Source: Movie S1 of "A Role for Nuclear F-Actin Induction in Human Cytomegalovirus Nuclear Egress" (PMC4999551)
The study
The authors infect human foreskin fibroblasts with HCMV, a herpesvirus that replicates its DNA in the nucleus, and use fluorescence and electron microscopy, viral mutants with tags and drugs to study actin in the nucleus and its possible relation to the virus.

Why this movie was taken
It is the live-cell recording that accompanies images of fixed cells. The fibroblasts stably express LifeAct-GFP-NLS (green), an actin-binding peptide fused to GFP and a nuclear localization signal, used to visualize filamentous actin; the probe is mainly, but not only, in the nucleus. Cells were infected with wild-type HCMV (MOI of 3) and imaged directly afterwards by epifluorescence. Single panel, one colour; no separate marker identifies infected cells. The printed clock gives hours postinfection (hpi), 0 to 28. Images were reportedly taken every 3 min, but the interval between movie frames is uncertain, so use the clock. No scale bar is visible in the frames supplied.

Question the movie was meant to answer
Does the distribution or appearance of the nuclear actin probe change over time after HCMV is added, and if so, when and how?

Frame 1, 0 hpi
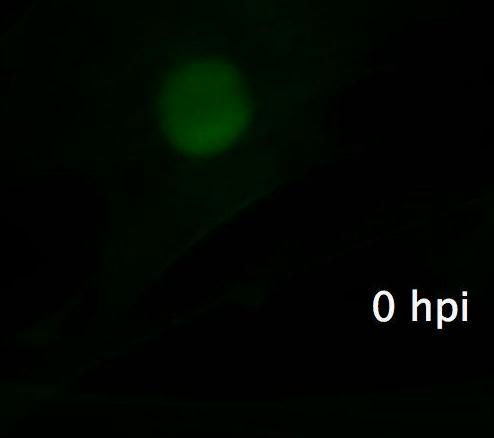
A human fibroblast keeps actin in its nucleus as well as in its cytoplasm. Importin-9 brings actin monomers in, with cofilin either joining it or, as newer binding work suggests, mainly helping to supply free monomers (PMC12860355), and exportin-6, with profilin, carries them out. In most resting somatic cells nuclear actin is therefore largely monomeric or in very short polymers. Long nuclear filaments are known from other work to form only briefly, for instance after serum stimulation or DNA damage. LifeAct-GFP-NLS enters through the nuclear pores and binds actin, so it would reveal filaments as lines or bundles above a diffuse pool of unbound or monomer-bound probe. HCMV has to deliver its genome to this nucleus, replicate it there and later move new capsids out, and the experiment asks whether nuclear actin reorganizes along the way.

At 0 hpi the fibroblast holds the probe in one smooth, rounded nucleus, somewhat brighter along one side, with no resolvable filaments. That fits a mainly unpolymerized pool, though epifluorescence blur could hide short or sparse filaments. A little probe remains in the cytoplasm, faintly outlining the cell's edge, probably on cortical actin or a stress fibre. Virus has only just been added, so this is effectively the cell's own baseline; nothing here shows whether this cell will become infected.

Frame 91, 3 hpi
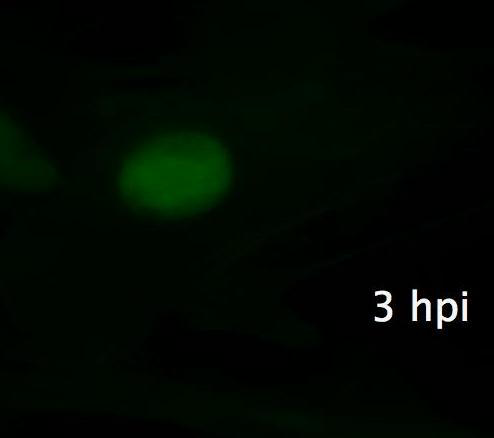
The fibroblast moves and reshapes its nucleus over these three hours but shows no sign of assembling nuclear filaments. The nucleus first widens and dims, then becomes a brighter, narrower oval and shifts by less than its own diameter. This is probably cytoskeletal force passing through LINC complexes as the cell spreads and migrates. A flatter nucleus spreads the same probe over more area and a thicker one concentrates it, so much of the dimming and brightening need not mean polymerization. The total nuclear signal also rises by about a fifth, which a change of shape alone would not give, so the nucleus is probably gaining some probe as well.

A broad, soft-edged band crosses the nucleus early, changes position and fades by about 2–3 hpi, before the centre brightens. It looks more like uneven nuclear thickness or overlying cytoplasmic actin than a nuclear filament bundle. A neighbour's nucleus, about half as bright, has now moved into view beside the cell.

In other work, HCMV capsids reach the pores and immediate-early genes switch on within these hours. If that is happening here, it has not visibly reorganized nuclear actin.

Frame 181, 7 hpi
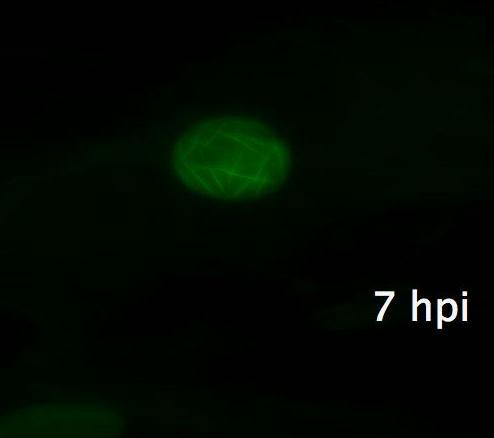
The fibroblast is now polymerizing actin inside its nucleus. The probe is diffuse through 4 hpi, faint lines emerge near the nuclear edge at about 5 hpi, and by 6–7 hpi long, straight filaments cross one another through much of the nucleus. They run at many angles and stop at the nuclear boundary, which argues against overlying stress fibres; the thicker ones are probably bundles. Sharper focus may exaggerate the onset, but the network keeps gaining contrast after the nuclear outline has sharpened. One long filament stays recognizable from 6 to 7 hpi, outlasting the brief serum-induced filaments reported elsewhere. Filaments skirt a dim central area, possibly a nucleolus.

In other work, HCMV immediate-early and early genes are active by now, well before substantial viral DNA replication, so an early viral product could be driving nucleation, perhaps through formins. Stress or LifeAct stabilization remains possible: a passing neighbour's nucleus stays diffuse, but it is dimmer and blurred, and neither cell's infection is marked.

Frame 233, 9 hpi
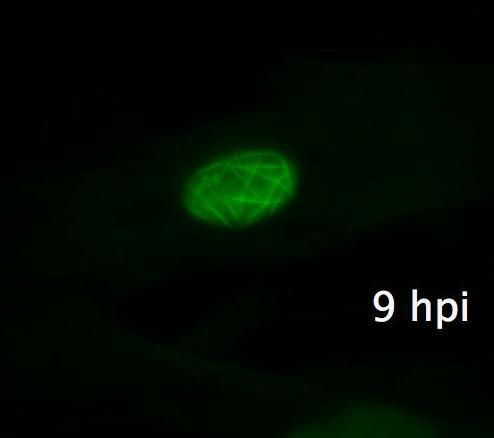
The fibroblast is reinforcing a nuclear actin network that it keeps in place, rather than continually tearing it down and rebuilding it. The long filament across the lower nucleus, the short fan beneath it and a bundle at one end all stay recognizable for much of these two hours, while new crossing lines appear between them and existing ones brighten. As the nucleus shifts and its long axis tilts, the filaments largely turn with it. This supports an intranuclear location and suggests that they are crosslinked or held by chromatin or the lamina. Individual subunits could still be exchanging.

The cell is also loading more probe into this nucleus: the total nuclear signal rises by about a third while the outline shrinks by roughly an eighth. Thickening alone would concentrate the probe without adding to the total, so import, synthesis or retention on new filaments is probably involved. Brightness still does not measure polymer, and the added lines are better evidence. More LifeAct could itself stabilize filaments, as reported in other cells (PMC10885181).

In other work, new HCMV capsids appear much later, so this network probably forms before there are any to move. The neighbour's blurred nucleus still shows no filaments.

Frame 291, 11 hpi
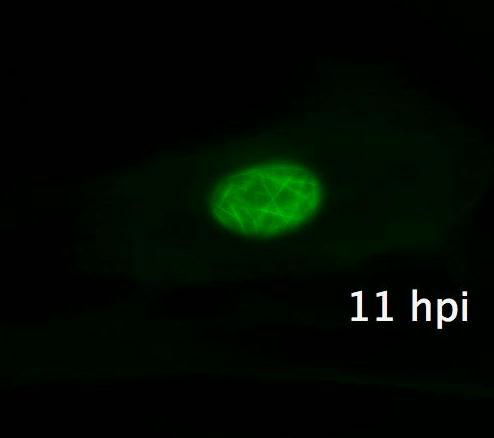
The fibroblast now maintains and remodels its nuclear actin network more than it extends it. A pair of long filaments crossing near the middle of the nucleus becomes clear late in the ninth hour and stays recognizable through 11 hpi, and part of the short fan near the edge also lasts. The long lower filament loses its clean, straight course and some peripheral lines fade, so parts of the network probably disassemble, bend or leave focus. Rising diffuse signal also lowers filament contrast, so weaker lines need not mean less polymer.

The filaments border two rounded dim areas, one on each side of the crossing. These are probably nucleoli or other actin-poor domains; early viral replication compartments are possible, but no marker identifies them.

The faint cytoplasmic outline becomes shorter and more compact, suggesting that the cell is retracting. HCMV contracts fibroblasts early in other work, but ordinary migration could do the same.

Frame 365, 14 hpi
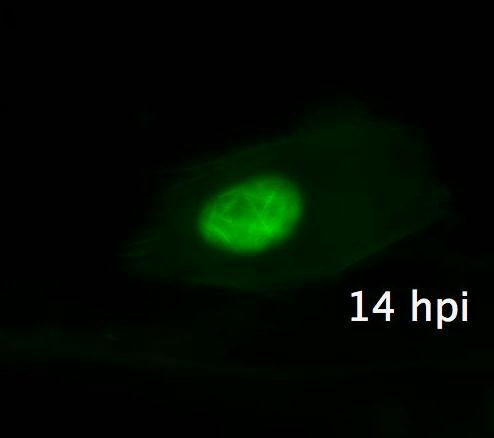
The fibroblast is drawing in its cell body while keeping much of its nuclear actin network. Its cytoplasmic outline shortens steadily at both ends, with fine spikes, probably retraction fibres, left at the edges from about 13 hpi, and the cytoplasmic probe becomes easier to see. This strengthens the case for retraction over simple migration. In other work, HCMV causes such contraction early, with loss of adhesion, but that cause is not shown here.

Inside the nucleus, the central crossing and the bundle at one end persist as the nucleus tilts and shortens slightly, so this scaffold has lasted hours. A long line across the lower nucleus sharpens near 14 hpi, then blurs as diffuse signal rises there. A contracting cell probably thickens its nucleus, adding out-of-focus light, so the lost contrast need not mean disassembly.

The main dim domain beside the crossing does not clearly enlarge, which favours a nucleolus over a growing replication compartment.

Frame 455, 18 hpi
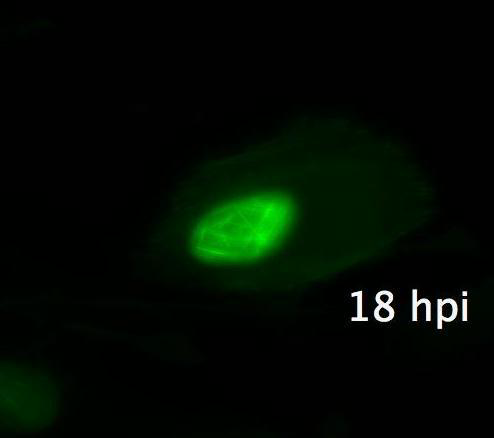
The fibroblast keeps its nuclear actin scaffold while the nucleus around it becomes narrower and more angular. The central crossing stays recognizable for the whole interval, though faint at times, so this part of the network has now lasted at least seven hours. A line running along the nuclear edge shows up by about 16–17 hpi. The bright bundle near one end can be followed throughout: it swings by about 30 degrees and by 18 hpi lies straight along the lower border, whereas the nucleus itself tilts by only about 5 degrees. The cell therefore reorients an existing bundle within the nucleus rather than building this one anew, probably as the narrowing border pushes against it. The scaffold is persistent but not rigid.

The cell edge retracts only slightly now, more slowly than before, so cytoplasmic tension may be squeezing the nucleus. Stiff internal bundles could also help set its angular shape, but the movie cannot separate these forces.

The dim domain flattens and loses contrast rather than expanding, so there is still no sign of a growing replication compartment. Neighbouring nuclei that come into view are dimmer and show no clear filaments, but they are blurred.

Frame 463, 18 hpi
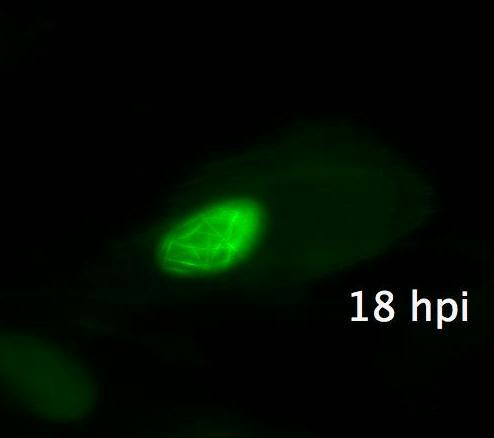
The fibroblast has begun to spread again: it pushes a new, thin protrusion from its narrow end and moves its nucleus after it. From just after 18 hpi a faint fan of cytoplasm grows out ahead of the nucleus, advancing by about half a nuclear length in some 20 minutes, while the nucleus follows by about a third, slowly at first and then faster. The opposite cell edge draws in by only about a tenth. This is probably a lamellipodium, built by Arp2/3-driven actin assembly, with the nucleus pulled or pushed forward by actomyosin, or by dynein on microtubules, through LINC complexes. The retraction of the previous hours has given way to renewed polarity. In other work, HCMV repositions the nucleus later using microtubules from its assembly compartment; nothing here shows that.

The actin network travels with the nucleus. The central crossing and the bundles at the leading end keep their relative positions, strong support for an intranuclear scaffold rather than overlying stress fibres. Several lines sharpen together, so better focus is likelier than sudden polymerization.

A neighbour's nucleus moves further into view close to the new protrusion, still diffuse but dimmer and blurred.

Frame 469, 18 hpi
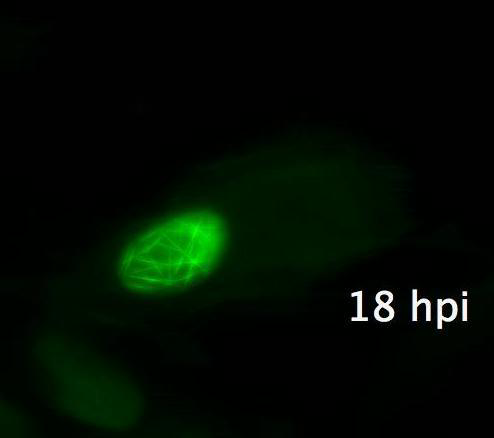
The fibroblast is stretching out rather than yet moving as a whole. In about a quarter of an hour its new protrusion widens and advances, and the nucleus travels another third of its length toward it, but the trailing edge draws in by only about a tenth of a nuclear length. A neighbour's nucleus moves the opposite way, so stage drift cannot explain this. The order, front first, then nucleus, then rear, suggests that forces on the nucleus act before the rear adhesions give way.

The nucleus also spreads, its outline growing by more than a tenth as the cell flattens out again, which reverses part of the narrowing seen while the cell was retracted. A flatter nucleus carries less out-of-focus light, so this probably explains why fine lines between the bundles become clearer, though some new assembly is possible. The actin network rides along without being rebuilt: the crossing, the side bundles and the lower bundle keep their places relative to one another. The scaffold therefore withstands rapid nuclear transport and spreading, consistent with crosslinking or anchoring inside the nucleus.

The neighbour's nucleus remains diffuse, but it is dim and blurred, so filaments there cannot be excluded.

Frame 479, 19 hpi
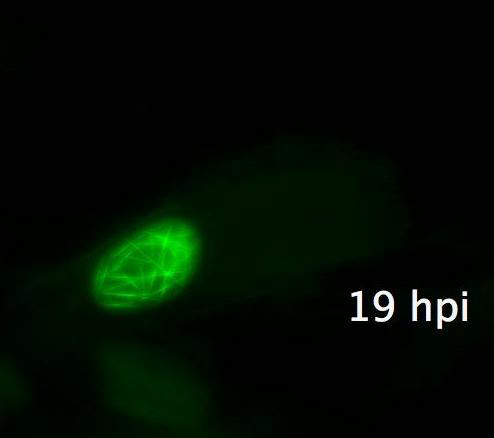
The fibroblast keeps driving its nucleus forward, with the rear of the cell still lagging behind. The nucleus advances steadily by about a quarter of its length, while the broad trailing edge draws in only slightly. This fits forces acting directly on the nucleus, with rear adhesions releasing more slowly. A faint, spread front lies ahead of the nucleus and joins the cell body, so this is migration behind a real protrusion rather than transport within an unchanged cell, although a neighbour's cytoplasm partly overlaps it. The nucleus widens a little further as the cell spreads.

Inside, the actin network combines a stable frame with more changeable finer parts. The large crossing, the side bundles and the lower bundles hold their relative positions, whereas short lines between the central and lower bundles change in angle and clarity while their neighbours stay sharp. Some of these short filaments are probably turning over or pivoting, though small focal shifts could contribute.

The dim domain beside the crossing stays bordered by filaments without clearly expanding. The neighbour's nucleus glides past the opposite way, still dim and without resolvable filaments.

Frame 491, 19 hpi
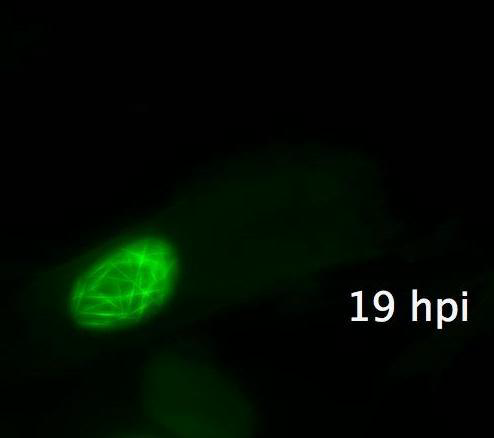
The fibroblast keeps moving its nucleus forward while its rear begins to let go unevenly. The nucleus advances steadily by about a quarter of its length in half an hour. The trailing edge hardly moves along its upper part, but its lower corner pulls in by up to about a sixth of a nuclear length, mostly in the second half of the interval. This fits rear adhesions that release at different times and then yield to actomyosin contraction, although adhesions and myosin are not labelled.

Inside the nucleus, the main crossing and the paired lower bundles hold their places. The short, angled filaments between them give way to a straighter, more continuous line across the lower nucleus, with longer oblique lines meeting it. The cell is probably aligning or bundling short filaments, or extending some of them; a slight tilt or focal shift could also join the segments visually. The outer bundles staying sharp makes general defocus a less likely explanation.

The dim domain does not expand, and the neighbour's nucleus still shows only diffuse probe.

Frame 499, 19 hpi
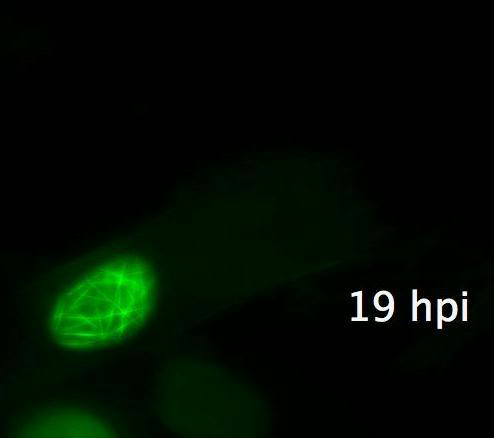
The fibroblast is now bringing most of its rear along with its nucleus. The nucleus advances by about a quarter of its length in some 20 minutes, most of it late in the interval, and the faint trailing edge, including the upper part that had held back, follows by more than half that distance. More of the rear adhesions are probably giving way. The lower margin of the tail becomes a straighter, finer line, as if stretched between the moving cell body and adhesions that still hold; this tension is inferred.

The nuclear scaffold rides along. The main crossing, lower bundles and straight line across the lower nucleus persist, so that line was not just a momentary focal effect. Short oblique filaments beneath it still change angle and contrast from moment to moment, consistent with local turnover or pivoting between stable bundles, though slight tilts could mimic this. The dim domain again does not expand.

A second, brighter neighbour's nucleus enters and looks smooth. Low probe alone is therefore a weaker explanation for the lack of filaments in neighbours, but this nucleus is blurred and only partly visible.

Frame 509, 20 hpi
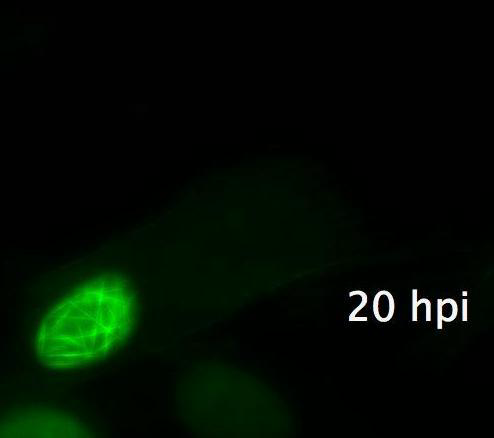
The fibroblast brings its rear up with its nucleus again, so the tension inferred earlier seems to be partly relieved. The nucleus advances by about a quarter of its length, hardly moving at first, then making a quick step and slowing, while the broad faint trailing edge draws in by a similar distance. A fine line is left trailing from the lower margin, probably a retraction fibre or narrow tail still attached to the substrate. Stepwise movement fits adhesions that resist and then release, although none are labelled.

The nuclear actin scaffold survives the step: the main crossing, the line across the lower nucleus and the bundles below it keep their arrangement. More fine, parallel lines become visible around these lower bundles, suggesting lateral bundling or added filaments, though a slight tilt could bring existing ones into focus. Oblique lines beside the dim domain still vary in contrast, and the domain does not expand.

Both neighbouring nuclei remain smooth, but they are still blurred.

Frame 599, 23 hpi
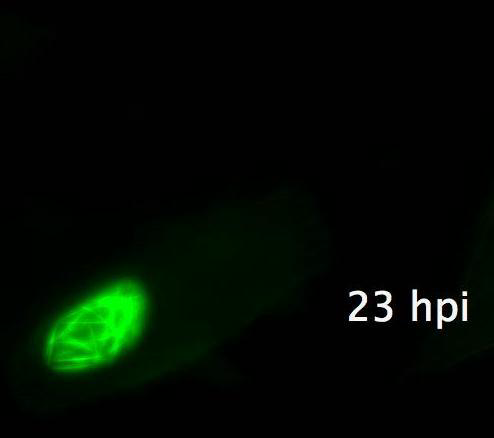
The fibroblast stops driving its nucleus forward as its front withdraws. The nucleus swings more upright within the first 40 minutes or so, then gradually swings back while narrowing and drifting rearward by about a quarter of its length. The cytoplasm ahead of it, which had reached beyond the field, shortens by about 21–22 hpi to a tip close to the nucleus, then rounds off and holds. The trailing edge draws in early by about a fifth of a nuclear length and then also holds. The cell has probably lost its leading protrusion, leaving the forces on the nucleus more balanced.

The lower bundles and the lines framing the central dim domain turn with the nucleus and survive its narrowing, so the scaffold deforms without collapsing. The rear half brightens most, becoming a nearly continuous band by about 22 hpi. The total nuclear signal rises by at least a fifth over this interval, so more probe is held there, but nuclear thickening and display saturation also merge lines within the band.

Two small dim pockets stand out against that bright region. Both were already present between bundles by the end of the migration, and one can be followed back to about 18 hpi. They are therefore more likely to be gaps framed by bundles, or nucleoli, than newly formed replication compartments; HCMV DNA synthesis starts around 24 hpi in other work.

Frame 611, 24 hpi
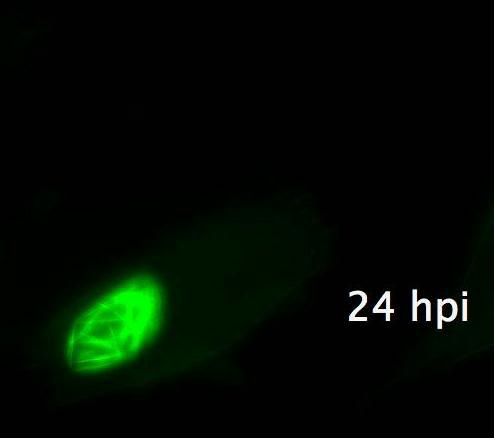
The fibroblast pulls its former front back, and its nucleus shifts toward the old rear with it. In about half an hour the nucleus travels by roughly a seventh of its length, slowly at first and then faster. The faint cytoplasm on its former leading side draws in late and quickly, while the far edge stays nearly still. Adhesions at the former front have probably released, letting actomyosin pull the cell back, either in a change of polarity or in renewed contraction; so short a movement cannot tell which.

The actin scaffold again moves as a unit. The lines framing the central dim domain and the lower bundles persist as the nucleus turns slightly more upright and shortens. The small dim pockets in the bright rear half lose contrast rather than expanding, which argues against growing replication compartments there. Added polymer could be filling them, but nuclear thickening or a slight tilt would also hide them beneath out-of-focus light.

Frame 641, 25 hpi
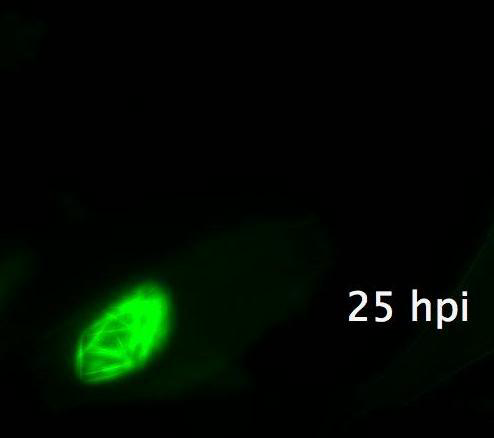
The fibroblast is shuttling its nucleus back and forth rather than steadily reversing its migration. The nucleus first drifts toward the nearer end of the cell by less than a tenth of its length and pauses. It then steps back somewhat farther around 25 hpi, with the faint cytoplasm beside it following roughly the same course. The far edge stays nearly still, although the broad cytoplasm narrows along one side. Competing actomyosin or microtubule forces from the two ends probably alternate, with no settled polarity.

The actin network rides through both movements. The filaments framing the central dim domain, the edge bundle and the parallel lower bundles keep their arrangement, and this persistence fits a crosslinked or anchored scaffold. Small dim pockets in the bright half remain visible, with varying contrast and no clear enlargement. That makes masking by out-of-focus light likelier than filling by new polymer, and still gives no evidence of growing replication compartments.

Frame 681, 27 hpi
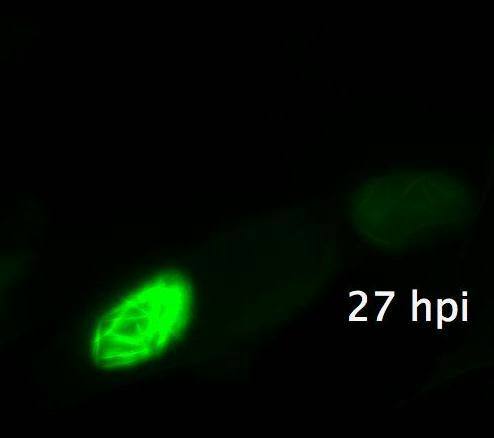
A second fibroblast has nuclear actin filaments too, so the network is not peculiar to the first cell. The neighbour's nucleus looks blurred when it enters at about 26 hpi. It moves past the first cell's broad end by nearly two of its own lengths in half an hour, then slows. By late in the 26 hpi clock hour it shows oblique lines meeting in a peak, and by 27 hpi also an arc near its edge. The lines keep their arrangement as the nucleus goes on moving, which favours filaments in the nucleus over cytoplasmic fibres crossing it. Sharper focus probably revealed existing filaments rather than their birth. Because this nucleus is so dim, a high LifeAct level seems less necessary for filaments, and the smooth look of earlier blurred neighbours is weaker evidence that they lacked them. Its infection is still unmarked.

The first fibroblast barely moves its nucleus until after 26 hpi, then advances it by nearly a fifth of its length toward the broad cytoplasm, where a side lobe has withdrawn. Its central frame, edge bundle and lower bundles keep their arrangement, consistent with an anchored scaffold. The dim pockets do not enlarge.

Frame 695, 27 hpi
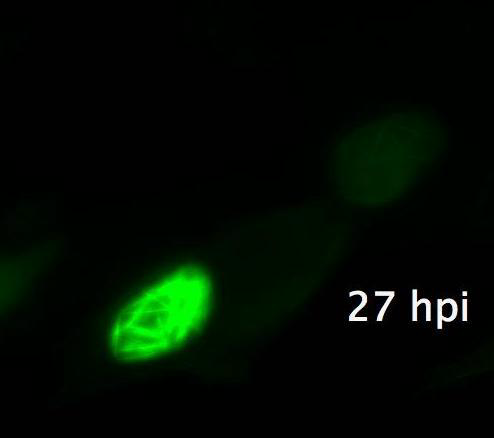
The first fibroblast is moving toward its broad end again, this time with cytoplasm that seems to advance too. Its nucleus travels fairly steadily by about a sixth of its length, and the faint far edge pushes outward by a smaller distance as the neighbour's nucleus moves off. Protrusion there would fit renewed polarity toward that end, perhaps helped by the space the neighbour leaves, but the edge is very dim.

The actin scaffold again travels intact: the triangle of lines framing the central dim domain, the edge bundle and the lower bundles hold their arrangement. The small dim pockets in the bright half do not enlarge.

The neighbour swings its nucleus more upright by about 20 degrees and makes it rounder while carrying it about half its length. For at least the first 25 minutes its peaked pair of lines turns and travels with it, as filaments fixed inside the nucleus would and overlying cytoplasmic fibres would not. Its edge arc fades and the lines lose contrast late in the interval, through tilt, defocus or partial disassembly. A second cell with nuclear filaments is therefore well supported, although the movie cannot show whether infection caused them.

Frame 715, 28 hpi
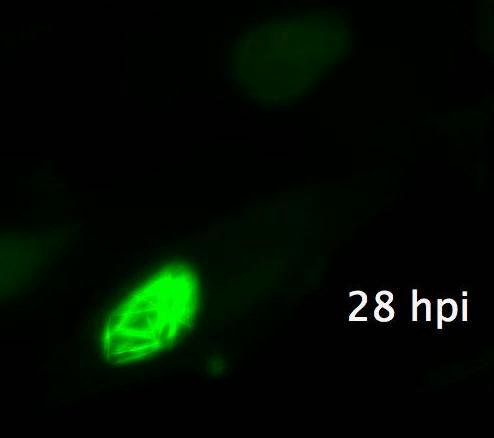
The fibroblast is letting go of one attachment while keeping its nuclear actin scaffold. A faint side lobe near the nucleus holds until about 28 hpi, then collapses within about five minutes, leaving a compact, brighter spot. Released adhesions and actomyosin contraction probably rounded it up, though a bleb or cell fragment is possible. At the same time the far cytoplasm becomes a longer, very faint taper, perhaps as tension shifts, while the nucleus pauses, then drifts back by about a tenth of its length. Renewed polarity toward that end was therefore too firm a reading.

The triangle around the dim domain and the lower bundles persist, with finer lines and gaps resolving near the nuclear edge; local bundling or better focus could explain this. No dim pocket clearly expands. The neighbour's nucleus travels about one and a quarter times its own length; its peaked lines stay faintly visible to about 28 hpi, then can no longer be resolved, so defocus or disassembly are both possible. In the first cell, actin filaments appeared by 5–7 hpi and remain at 28 hpi, but the movie alone cannot show that HCMV caused them.

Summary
Fibroblasts normally keep most nuclear actin unpolymerized by balancing import, export and nucleation. In the main cell, the LifeAct-GFP-NLS signal was diffuse through about 4 hpi. Faint lines appeared near 5 hpi, and long, crossing filaments spanned the nucleus by 6–7 hpi. The cell then kept and remodelled this network: a central crossing lasted from about 9–11 hpi to at least 20 hpi, one bundle swung about 30 degrees within the nucleus from 14 to 18 hpi, and shorter lines changed angle and contrast. The cell body retracted from about 11 to 14 hpi. Just after 18 hpi it put out a new protrusion; the nucleus followed and widened, and the rear came in last. After about 20 hpi the front withdrew and the nucleus shuttled back and forth. The filaments travelled and turned with the nucleus, so they are probably crosslinked or anchored inside it. The total nuclear signal rose about fourfold over the movie while neighbours passing at different times were not progressively brighter, so this nucleus gained probe. From about 22 hpi one half became nearly continuously bright, partly through display saturation, and by 28 hpi dense bundles framed a dim domain. Formins or other nucleators, perhaps switched on by an early viral product, probably built the network, but none is labelled.

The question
The probe's distribution clearly changes in one cell: it goes from smooth at 0 hpi to faint lines around 5 hpi, a filament network by 6–7 hpi, and dense, persistent bundles through 28 hpi. A dimmer neighbour also shows lines at 26–28 hpi that turn with its nucleus for a time, so the network is not unique to one cell, but its onset was not seen; other neighbours look smooth and are blurred. A fixed infected cell from the same study, imaged in three dimensions at 24 hpi, has similar bundles around and across its nucleus. The movie therefore answers when and how the probe changes in this cell, but only partly answers whether HCMV is responsible: it has no mock-infected cell or infection marker. Focus, nuclear thickening and LifeAct stabilization could affect onset and brightness, although lines that persist and turn with the nucleus are good evidence for filaments. No capsids are visible, so a role in their movement is untested.

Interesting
First, filaments appear many hours before new capsids are expected from other work. An immediate-early or early viral product, or a stress response to entry, could trigger them. The cell's later retraction has a parallel: HCMV rounds fibroblasts from as early as 6 hpi and needs newly made viral proteins, but not viral DNA replication, to do so (PMC5686157). I am fairly confident of the timing in this cell, not the cause. Compare mock, UV-inactivated and wild-type virus, and block viral DNA synthesis, in many cells with an infection reporter.

Second, the main bundles persist for hours during nuclear transport and turning, while finer lines vary and at least one bundle reorients as the nucleus narrows. A crosslinked frame that can deform could stiffen the nucleus. The probe also accumulates as the network grows, and LifeAct can itself induce or stabilize nuclear filaments (PMC10885181). I am confident of the persistence, less so of slow subunit turnover. Photobleach single bundles, repeat with a low-affinity actin probe, and measure nuclear stiffness after disrupting nuclear actin.

Third, filaments skirt a dim domain that never clearly expands. It could be a nucleolus that excludes actin or, less likely, an early replication compartment. Smaller dim pockets between bundles, one present since about 18 hpi, do not grow either. Their identity is uncertain. Image a nucleolar marker and tagged UL44 together with actin, in three dimensions and beyond 28 hpi.

